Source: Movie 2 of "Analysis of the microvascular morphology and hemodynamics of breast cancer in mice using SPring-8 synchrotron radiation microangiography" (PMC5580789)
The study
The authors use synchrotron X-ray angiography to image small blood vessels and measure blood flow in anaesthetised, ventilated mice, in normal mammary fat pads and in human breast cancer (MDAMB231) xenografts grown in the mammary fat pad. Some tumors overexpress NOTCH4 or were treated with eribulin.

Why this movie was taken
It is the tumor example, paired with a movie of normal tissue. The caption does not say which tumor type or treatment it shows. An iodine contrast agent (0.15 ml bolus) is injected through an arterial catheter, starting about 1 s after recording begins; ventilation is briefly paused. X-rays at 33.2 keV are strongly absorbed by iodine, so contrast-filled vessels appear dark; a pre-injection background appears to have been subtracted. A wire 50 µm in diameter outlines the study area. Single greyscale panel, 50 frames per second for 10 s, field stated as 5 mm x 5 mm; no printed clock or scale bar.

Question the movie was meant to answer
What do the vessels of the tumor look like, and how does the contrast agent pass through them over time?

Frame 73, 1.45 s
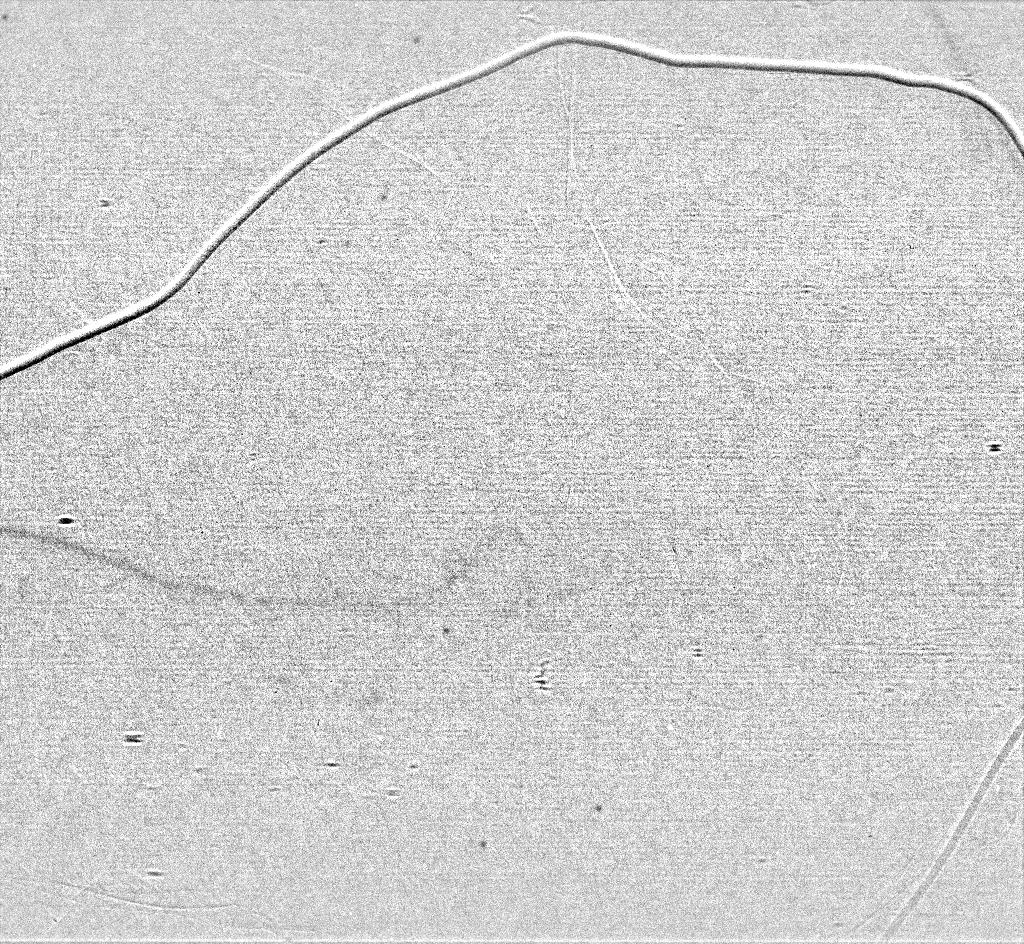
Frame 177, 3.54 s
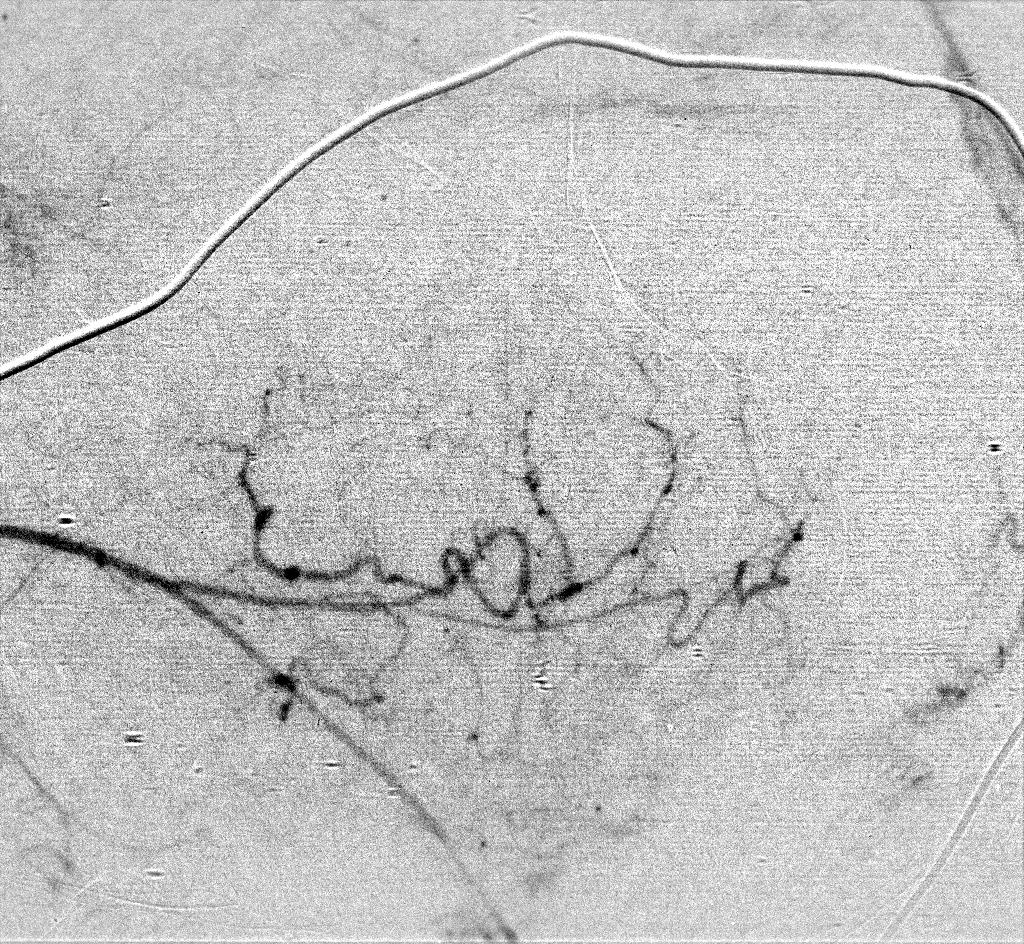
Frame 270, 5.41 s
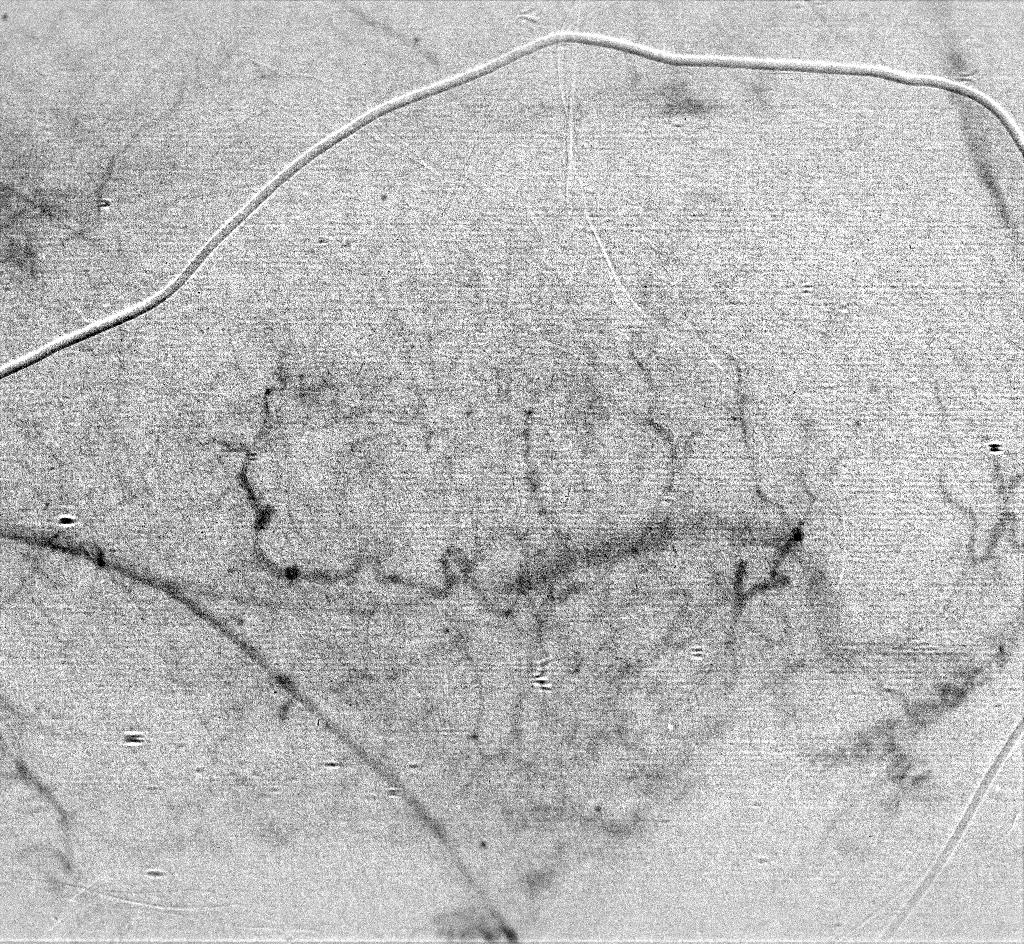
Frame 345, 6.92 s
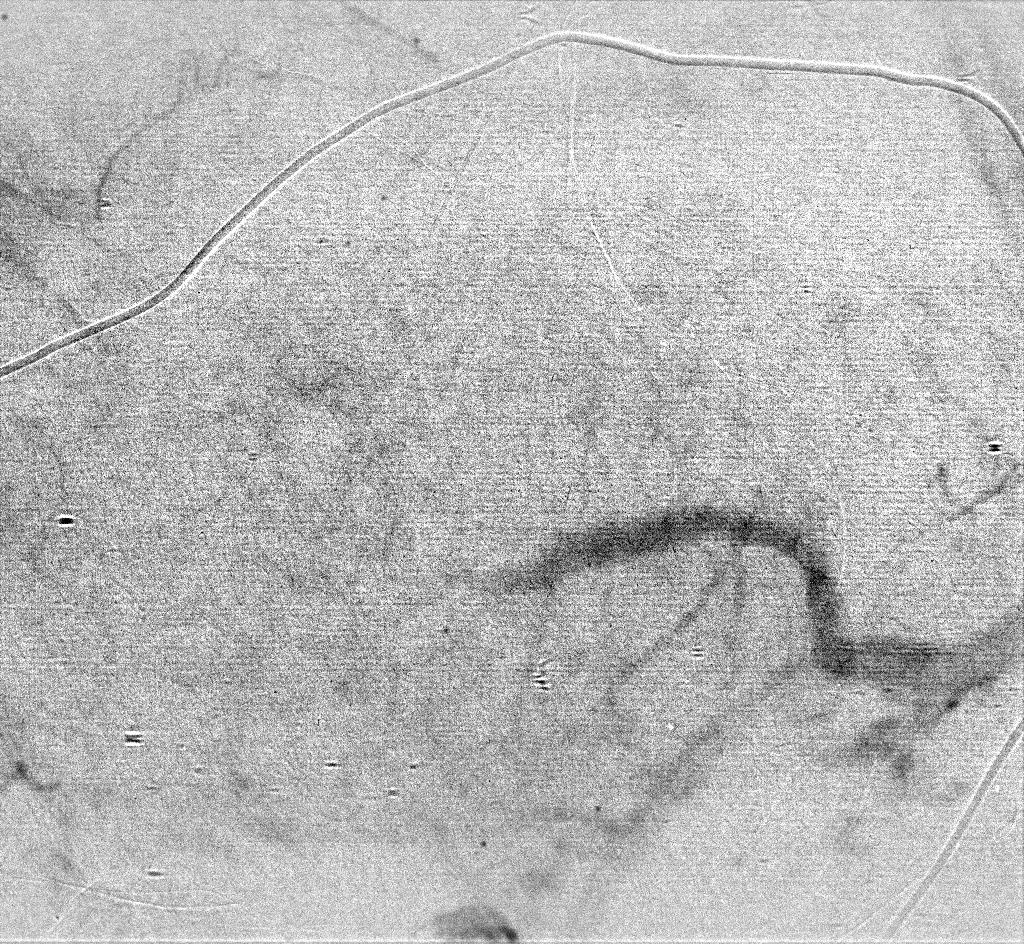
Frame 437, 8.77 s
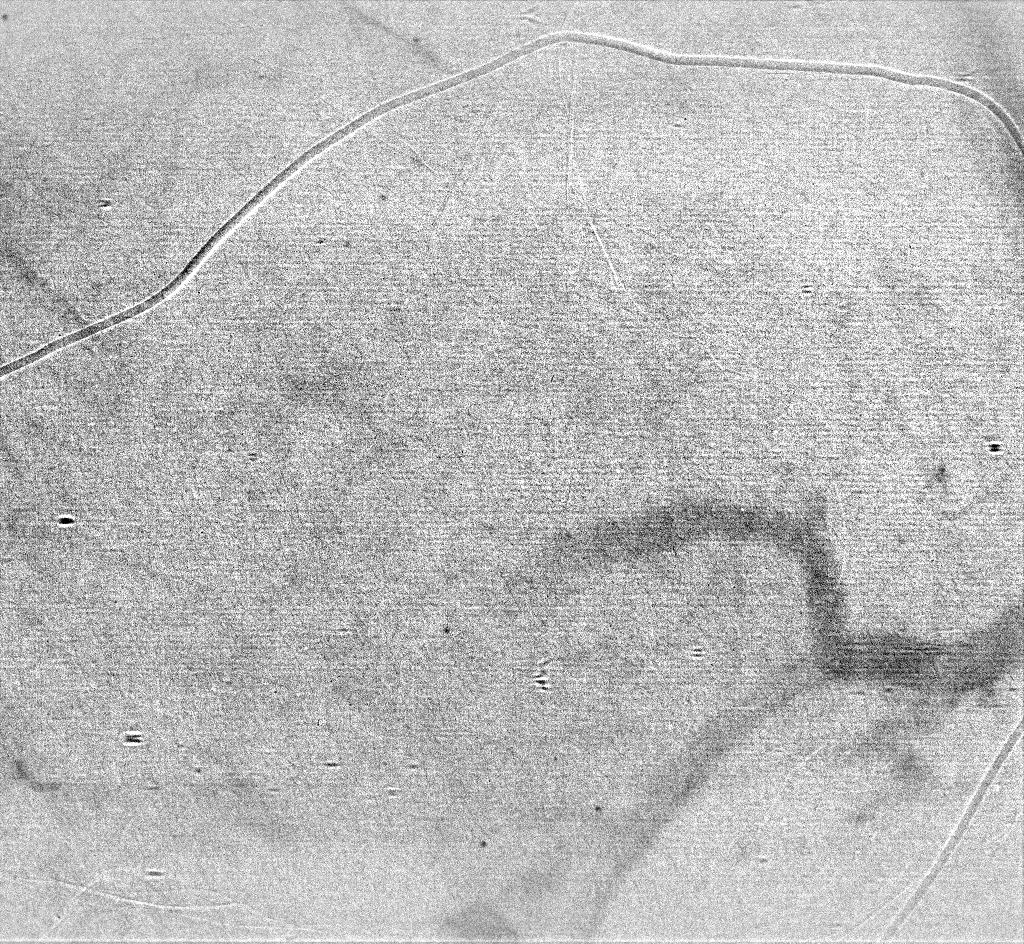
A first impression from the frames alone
The branch to the coil clears before the artery that appears to feed it, while the straight branch stays dark. At 4.85-5.41 s the branch to the coil and the coil itself have paled strongly, while the inlet artery and the straight branch remain clearly dark. The straight branch is still faintly visible at 6.00 s. Earlier, at 1.71 s, the coil branch was dark while the straight branch was faint. A single well-mixed inlet should not hold iodine while its fast daughter empties. Inference: either two arteries overlap in the inlet, or blood streams there, with the coil branch drawing an early, fast stream and the straight branch a late, slow one. An unlabelled supply joining the coil branch is also possible. The tortuous tumor route may therefore run ahead of the smooth, probably host, route, which runs against a simple picture of sluggish tumor arteries.

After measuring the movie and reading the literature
Tumor's feeding artery shows two contrast timings
In the one tumor movie available, the two sides of what looks like a single feeding artery fill and clear at different times, each matching one of its two branches, so the coiled branch half-empties about 0.8 s before the straight one; whether this is one artery with unmixed streams or two overlapping arteries is not settled.

Not settled first: whether the inlet is one artery or two overlapping arteries. Stereo imaging, an upstream view and a second tumor are missing, and the model test I could run did not separate the two. Everything here rests on one fork in one animal.

The observation itself is real. After background subtraction and normalising each vessel to its own peak, the coil branch half-fills at 1.55 s and half-clears at 5.05 s; the straight branch does so at 1.89 s and 5.85 s. The coil branch plateaus early while the straight branch climbs until about 4.5 s. Thickness and haze, the first reader's refutation test, do not explain this.

The inlet contains both courses. Just before the fork its upper strip half-clears at 4.88 s and its lower strip at 5.73 s; at the left image edge, 0.7-0.9 mm earlier, they already differ. During washout the dark band narrows from 13 to about 8 pixels and moves downward. Two daughter curves reproduce 99.6% of the inlet signal against about 98% for one.

Some measurements went against a simple reading. A lateral clearance gap also appears inside the branches (0.40 and 0.66 s) and in 5 of 8 normal-movie segments. Tissue drift of up to 2 pixels probably explains much of that: removing it cuts the straight branch's gap to 0.10 s but leaves 0.54-0.64 s in the inlet. The inlet also has a filling gap before any drift, 0.24 s near the fork but only 0.10 s at the margin by the same measure.

One split round lumen fits with iodine density close to that of the branches; two tubes fit equally well only if allowed to be narrower and about 1.5 times denser. The summed branch areas equal the inlet's, as two continuing arteries would give. I put streaming at 50% and overlap at 33%. Gravity is disfavoured because the lower side fills last.

The claim that the tortuous tumor route outruns a host route is not supported: the delay is inherited from outside the field. The normal movie's inlet shows no split, 0 of 1.

The source paper treats what appears to be this inlet as one vessel and reports similar transit durations across branches; durations here, 3.5 and 4.0 s, hide most of the offset. Stream-dependent branch delivery is known from a bench hepatic-artery model, and tracer theory assumes mixing at forks. What remains new is a single in vivo example, useful as a caution about using one input curve.

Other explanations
1. Two arteries overlapping in projection that only appear to fork (about 33%). For: area before the fork (1577) equals the sum of the branches (811+752) at 4.0 s; free two-tube fit is as good as streaming; extra density at the left margin. Against: tubes with the branches' own geometry fit worse at the fork (rms 9.0-9.7 against 7.1-7.3) and badly at the margin (about 21 against 9).

2. Gravity layering of dense iodine (about 7%). For: mouse vertical, beam horizontal; contrast denser than blood; late iodine lies low. Against: the lower side fills last (1.89 against 1.59 s); the near-horizontal tumor artery at x 300-370 shifts at most 0.4 px in centroid although its outer strips differ by 0.28 s at half-clearance; normal vessels shift upward. Upright orientation is inferred.

3. Drift, haze, thickness or clipping as the main cause (about 5%). Drift plausibly explains most of the lateral gap in the straight branch (0.66 to 0.10 s when 2 px is removed) and the normal movie's gaps. It does not explain the inlet's rise gap, narrowing, or residual 0.54-0.64 s, nor the branch-to-branch lag.

4. Hidden inflow joining the coil branch (about 5%). Not needed: the upper strip is already early upstream of the fork.

5. Tortuous tumor route intrinsically faster than a host route: not supported. The lag is already present at the image edge, and the identity of the straight vessel as host is unproved.

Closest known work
NEAREST OPENED: PMC4522078 (passages), bench hepatic-artery model: microspheres released off-centre stay in laminar streams and distribute unevenly to branches. Same: position in the parent lumen determines the branch. Differs: in vitro, particles, much larger vessel, no washout timing.

PMC4192126 (opened in passages): tracer theory for arterial trees assuming good mixing at bifurcations; this fork would break that assumption if it is one lumen.

PMC3600257 (opened in passages): simulated bolus dispersion at a coronary bifurcation, with velocity slowed at the outer wall after the fork. Differs: simulation, much larger artery, no stream sorting at a next fork in the passages read.

Not opened, listings only: PMC5363551, blood supply times in window-chamber melanoma xenografts; PMC6492185, MRI separation of blood by source artery.

LEFT AS NEW: one in vivo example, in a tumor-feeding artery under 0.1 mm, of two timings side by side that match two branches. Ten searches of open titles and abstracts returned no such report.

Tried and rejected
First registration script failed on a library argument and was replaced. One-curve models of the inlet fitted worse than two. Gamma-kernel fit of the straight curve from the coil curve: implausible (mean lag 4.8 s), not used. Drift alone: simulated, insufficient for the inlet, but large enough to remove most of the straight branch's lateral gap. Gravity: disfavoured by front order and other vessels. Free two-tube against split-lumen models over five blurs, two drift corrections and two frame sets: indecisive by fit (the last lines were cut off). My earlier preference for one lumen from static profiles was weakened accordingly. Crossing additivity in the normal movie: 112 against about 48 plus 66, roughly additive. Top-right tumor vessel too noisy. Raw boxes without background subtraction clear later because tumor haze is included.

